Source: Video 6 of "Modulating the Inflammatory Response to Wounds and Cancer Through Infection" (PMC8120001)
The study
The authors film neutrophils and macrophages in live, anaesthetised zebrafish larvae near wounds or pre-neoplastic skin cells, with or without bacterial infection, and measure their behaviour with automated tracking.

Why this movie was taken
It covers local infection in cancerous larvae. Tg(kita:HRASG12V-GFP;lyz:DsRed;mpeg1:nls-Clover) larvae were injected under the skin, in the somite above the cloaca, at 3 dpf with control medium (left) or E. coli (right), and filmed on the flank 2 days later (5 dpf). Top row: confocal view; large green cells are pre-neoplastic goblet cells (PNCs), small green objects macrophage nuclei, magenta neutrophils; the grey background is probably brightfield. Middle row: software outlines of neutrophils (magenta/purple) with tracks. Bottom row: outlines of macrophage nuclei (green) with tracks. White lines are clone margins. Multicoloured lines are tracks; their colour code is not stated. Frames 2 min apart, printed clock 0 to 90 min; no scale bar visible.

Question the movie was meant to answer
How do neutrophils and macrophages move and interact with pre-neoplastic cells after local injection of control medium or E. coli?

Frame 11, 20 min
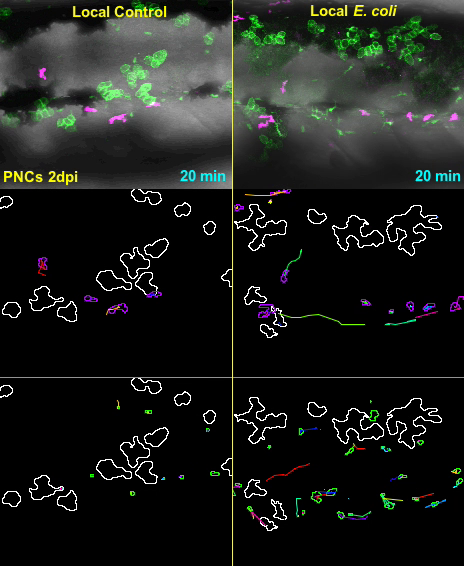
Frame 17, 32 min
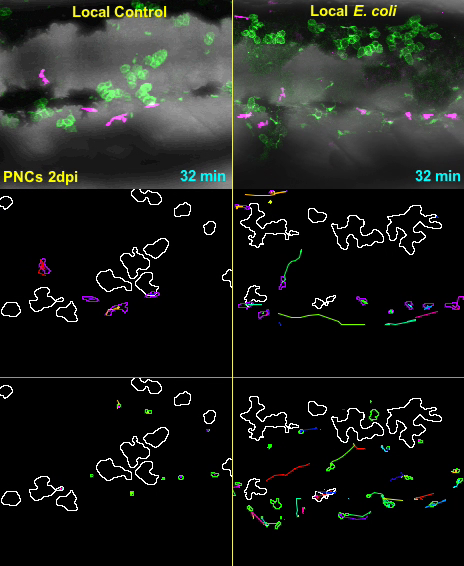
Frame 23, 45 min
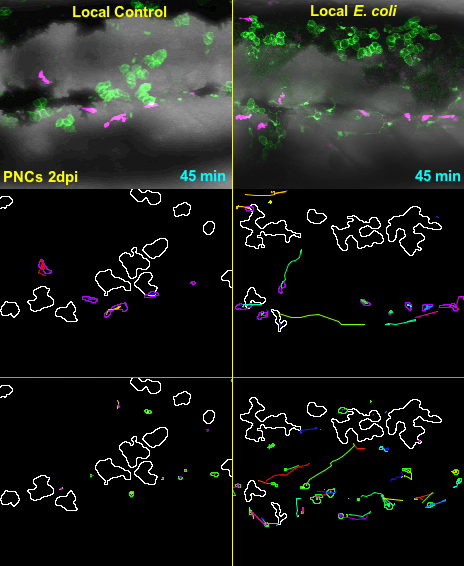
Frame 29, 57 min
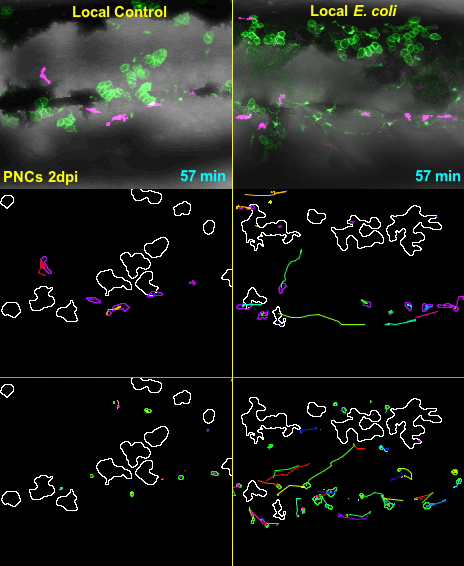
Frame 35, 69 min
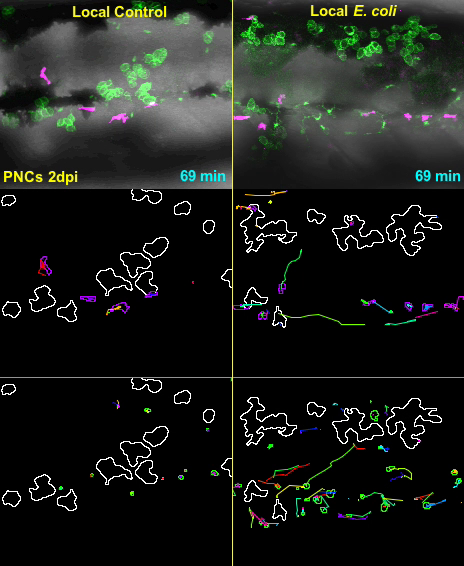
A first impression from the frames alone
A fixed beaded GFP arc persists after the adjacent cell body has left. Frames: a branched GFP-bearing cell creeps beneath the band early on. A row of GFP dots is then seen along much of that route, curving up to another branched cell in the band. From about 36 min it is nearly stationary, and it stays after the bright body at its end moves away at 55 to 59 min. Knowledge: migrating cells can leave retraction fibres with vesicles (migrasomes), and membrane-anchored GFP would mark such membrane. Inference: the arc could be a membrane trail or a long-lived bridge between two cells, and would offer later cells a track or signal. It could also be a process of a stationary cell, labelled debris, or a strand along a nerve or vessel.

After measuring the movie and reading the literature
A dotted arc appears after a cell passes
In one infected fish larva, a nearly still dotted green line beside an immune cell looks like a trail left by a passing cell, but its path was briefly empty after that cell's rear had gone and the dots then appeared from the other end, so it is more likely an arm of a second branched cell.

In the E. coli larva, a branched green cell crawls left below the flank band, and later a row of green dots lies along much of its route and bends up to another branched cell. The first reader proposed a membrane trail or a bridge, and listed a process of a stationary cell among the alternatives. This is 1 arc in 1 larva.

What cannot be tested here comes first: continuity between dots, cell identity, and depth. The movie is compressed, projected and taken every 2 min.

The observation stands. The row is about 75 µm long (scale from Fig. 3H), is well above background, and stays after the bright left body departs at 55-57 min. It is nearly stationary: averaged luma profiles 21 frames apart correlate at 0.82, close to the measurement ceiling. I had first said that the dots move, from noisy single frames; I withdraw that. Colour alone still suggests some change.

The order of events speaks against a trail. The moving object has a front body and a rear piece; the rear piece goes left from x370 to about x352 by frames 10-11. The lane behind it then drops to background, the two lowest values of the movie (1.3 and 1.1; every later frame is 3.6 or more). Signal returns from the right-hand cell's side towards the left, in luma and in colour, with no such trend in null rows. The right cell's body later shifts into the arc. A process of that cell fits best, at about 60%.

Measurements against this: dots this still would also suit a shed strand; dim dots fade again at frames 17-18, so part of the gap could be visibility; colour at the right end shows no clear rise; the tip map has 7-15% false positives. I therefore keep a trail at about 10% and a bridge at about 15%.

The fixed left block is separate. The authors' software outlined it as a nucleus, so a second small cell is likely, though a pinched-off rear is possible.

Movie 4 E. coli, without the kita oncogene, also has branched green cells and a long strand, so membrane GFP is not required. No second case of the sequence was seen in 5 other movies, sampled by eye.

The source paper shows no such arc in Figs 1, 3, 4, S3 or S4. The nearest known result is cytoplasmic tethers in the same model (PMC3001901); long dendrites of fish skin macrophages are also known (PMC12516128). Verdict: a real arc, with an ordinary cell process more likely than a trail.

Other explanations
1. Membrane trail or migrasomes left by the migrating cell: about 10% for the dots. For: long stillness. Against: empty lane after passage and filling from the far end; would require the trail to be out of view for two frames. For the left block, shed membrane or a pinched-off rear is about 25%: it is fixed and left behind, but it arrived as a compact body outlined as a nucleus.
2. Long-lived bridge between two cells: about 15%. From about frame 19 the line nearly joins both ends. When the left body leaves, the dots neither recoil nor fade (11.3 to 12.6), which does not support tension but fits a link to the left block that stayed.
3. Strand on a nerve, vessel or tissue seam: about 10% as the label, higher as a guide: a neutrophil was in the same lane at frame 1 and at about x340 by frames 2-3. Against a labelled structure: lane empty at frames 10-11.
4. Focus or codec making a pre-existing process appear: about 5% as the whole account; it would remove the growth claim but not the arc. Drift and bleaching do not explain it.
5. Airineme pulled by a macrophage: under 5%; such a filament trails the macrophage, here it follows after a gap.

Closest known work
Nearest: PMC3001901 (passages opened). Same V12RAS skin model; leukocytes leaving transformed cells usually leave cytoplasmic tethers, and macrophage dendritic shape is noted. Differs: those tethers join leukocyte and transformed cell; here the line runs from a branched green cell toward another green body. What is left as new: one dotted process lasting about 65 min along a lane just used by another cell.
PMC12516128 (passages opened): adult zebrafish Langerhans cells extend and retract long dendrites, one long dendrite contacting debris. Same kind of process; differs in age, and no dotted form was noted in the passages read.
PMC6746390 (passages opened): drawn-out tethers between neutrophil and macrophage during spore transfer; differs in cell pair and cargo.
PMC7479939 (passages opened): airinemes pulled by macrophages; differs in order of events.
PMC11473597, PMC9023195 (search results only): migrasome reviews; not opened.

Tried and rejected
My own earlier claim that the dots shift position: withdrawn, because noise-averaged luma profiles are nearly as stable as the left block (a check against). Chroma alone for the gap: rejected because the codec flattens weak colour; repeated in luma. Per-pixel tip map: 7-15% false positives, so backed by an onset-order test with null rows. Rigid drift as a cause: too small. Recoil or fading when the left body leaves: none.

